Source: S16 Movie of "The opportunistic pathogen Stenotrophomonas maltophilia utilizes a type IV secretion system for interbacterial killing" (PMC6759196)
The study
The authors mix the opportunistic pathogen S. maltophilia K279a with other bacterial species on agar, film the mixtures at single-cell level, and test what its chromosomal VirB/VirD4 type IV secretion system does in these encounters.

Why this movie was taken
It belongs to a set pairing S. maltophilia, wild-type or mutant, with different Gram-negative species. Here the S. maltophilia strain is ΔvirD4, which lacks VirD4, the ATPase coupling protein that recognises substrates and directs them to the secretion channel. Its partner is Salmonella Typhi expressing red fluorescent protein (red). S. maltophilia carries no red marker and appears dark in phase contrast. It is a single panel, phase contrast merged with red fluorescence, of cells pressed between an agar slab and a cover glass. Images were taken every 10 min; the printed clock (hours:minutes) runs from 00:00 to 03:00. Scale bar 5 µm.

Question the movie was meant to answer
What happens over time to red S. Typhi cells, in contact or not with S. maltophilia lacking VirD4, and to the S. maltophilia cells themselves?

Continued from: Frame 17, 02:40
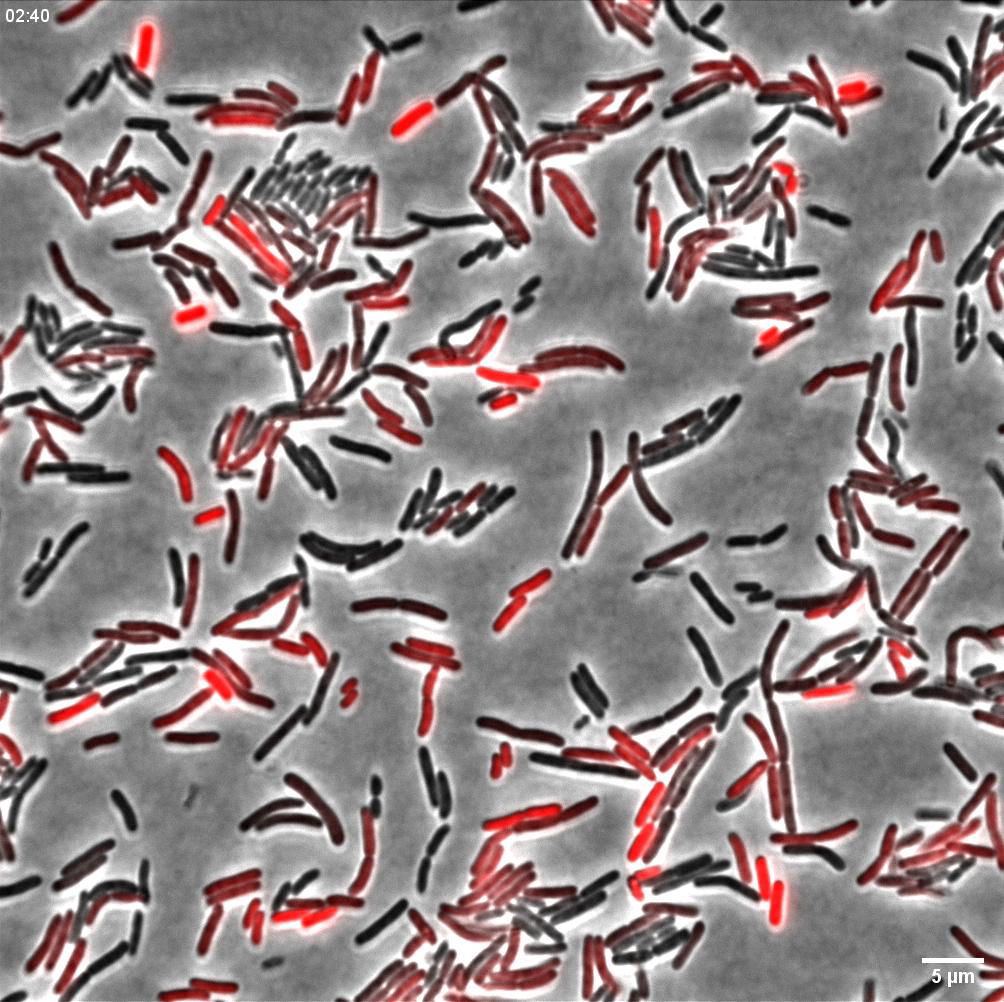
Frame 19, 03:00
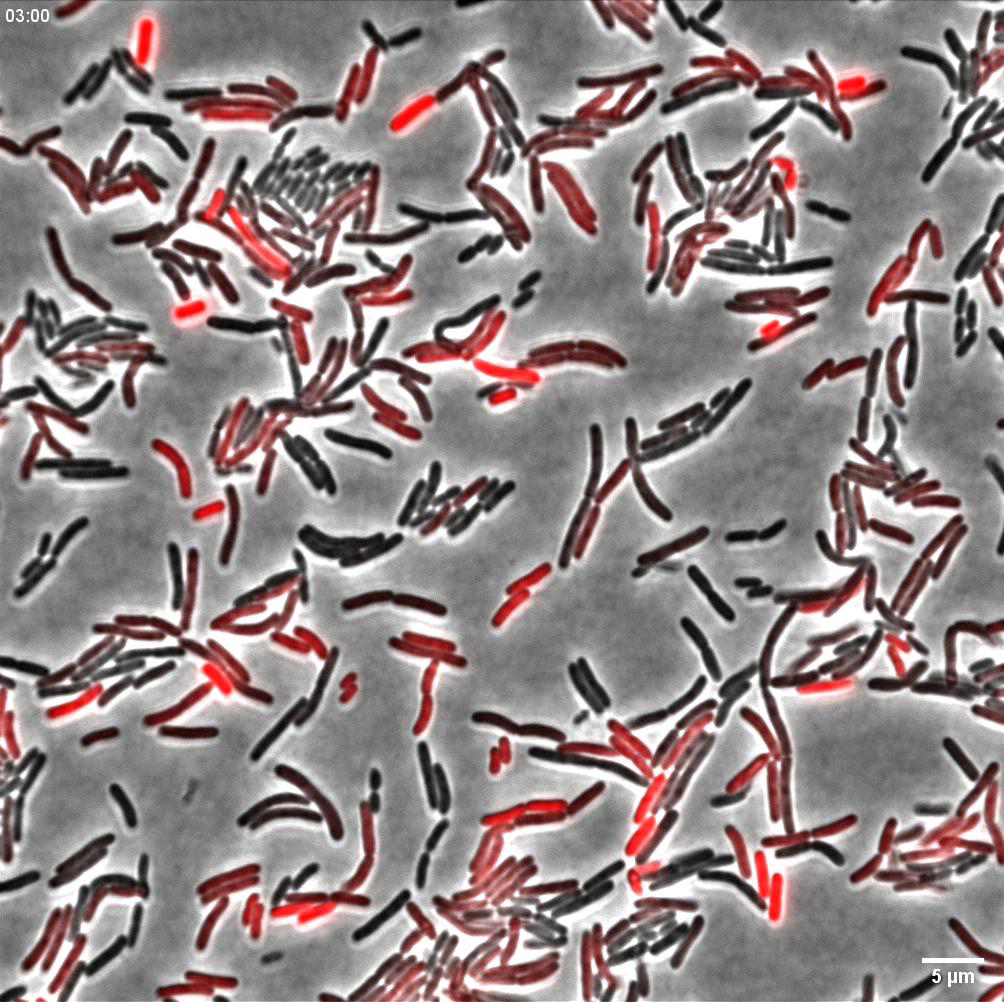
*S. Typhi* is still growing and dividing among ΔvirD4 cells at three hours, with no sign that contact has become harmful. A kinked *S. Typhi* rod close to darker neighbours has now parted into two offset daughters, both dense and RFP-positive. The bright *S. Typhi* cells in the crowded cluster below the raft have bowed, either from a finishing septum or because elongation against packed neighbours is buckling them. The two *S. Typhi* daughters within the *S. maltophilia* stack have slid further past each other and stay intact.

*S. maltophilia* lengthens slightly and its tight bundles stay packed. In the most crowded mixed cluster some rods of both kinds now look pale or streaked. The *S. Typhi* among them keep RFP, and the paling is gradual where cells cross, so they are probably tilted or overlapping rather than lysed, although an unmarked cell there cannot be judged by fluorescence. Elsewhere I see no new lysis.

Over these hours *S. Typhi* tolerated prolonged contact. The likely explanation is that, without VirD4, effectors are not recruited to the T4SS channel. Only the wild-type pairing can establish that VirD4 makes the difference, and rare or slower killing remains possible.

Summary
In Xanthomonadaceae, the VirB/VirD4 system is thought to kill touching neighbours by injecting antibacterial effectors. VirD4 recruits those effectors (PMC10933484), so the ΔvirD4 mutant should touch *S. Typhi* without delivering them. At 00:00 the two species were already mixed, giving touching cells and isolated controls in one field.

Growth was slight at 00:10. By 00:30 rods were longer, and *S. Typhi* had divided both away from *S. maltophilia* and in a chain touching it. From 00:50 to 01:40 rods of both species constricted and separated. An *S. Typhi* rod lying along the *S. maltophilia* raft divided by 01:20, and the cell enclosed in the stack by 01:40. From 02:10 to 03:00 daughters slid alongside one another. Total cell area rose about 1.7-fold in three hours, so growth was slow.

I saw no clear lysis: *S. Typhi* kept RFP, although many dimmed, and cells stayed phase-dark except in the densest cluster, where gradual paling probably reflects tilt or overlap. Each species therefore maintained its envelope and built septa beside the other. Individual growth rates varied widely.

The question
*S. Typhi* survive and divide whether or not they touch the ΔvirD4 mutant, and *S. maltophilia* also survives, elongates and divides. The movie answers this descriptive question clearly for three hours. The best evidence is the enclosed *S. Typhi* cell, which roughly doubled in length, from about 3.6 to over 7 µm, and divided by 01:40 between mutant cells, with the raft-edge division by 01:20 and the mixed-chain division by 00:30.

It answers only partly why contact is harmless. In the study's companion movie with wild-type *S. maltophilia*, more than ten *S. Typhi* cells beside it lose RFP abruptly between consecutive frames, some leaving pale ghosts; I found no such loss here. That points to VirD4-dependent delivery, but the two are single fields with different crowding, and complementation is still needed. Rare killing, slight growth inhibition and misidentified dim cells remain possible.

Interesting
1. Some short, RFP-bright *S. Typhi* barely elongate: one stays near 2.7 µm for three hours, and another divides by 01:20 into two tiny daughters that remain tiny. Yet a third equally short, bright cell grows from 2.6 to 6.2 µm, so high RFP alone does not set the pace. Reductive division, long lag or prior damage could explain the slow ones. I am sure of the slow growth, not its cause. Track length against RFP, with a chromosomal or different reporter.

2. Many elongating *S. Typhi* dim because they dilute RFP. One isolated, unsaturated rod lengthened from 4.3 to 9.7 µm while its total RFP stayed nearly constant; other cells gained up to about 40%. Leakage or strong bleaching would have lowered the total, so little net synthesis is the best reading. My confidence is fairly high for dilution, lower for the amount of synthesis, since bright cells saturate. Measure total RFP per lineage and vary the exposure.

3. The tight *S. maltophilia* raft expands only about a quarter in area, while *S. Typhi* at its edge elongate and divide. In the wild-type companion movie packed *S. maltophilia* groups expand strongly, so packing alone need not stop growth. These cells may be nutrient-limited, in a different starting state, or tilted so that growth is hidden. My confidence is low to moderate. Image in three dimensions, label the mutant, and compare pure rafts with sparse cells under varied nutrients.

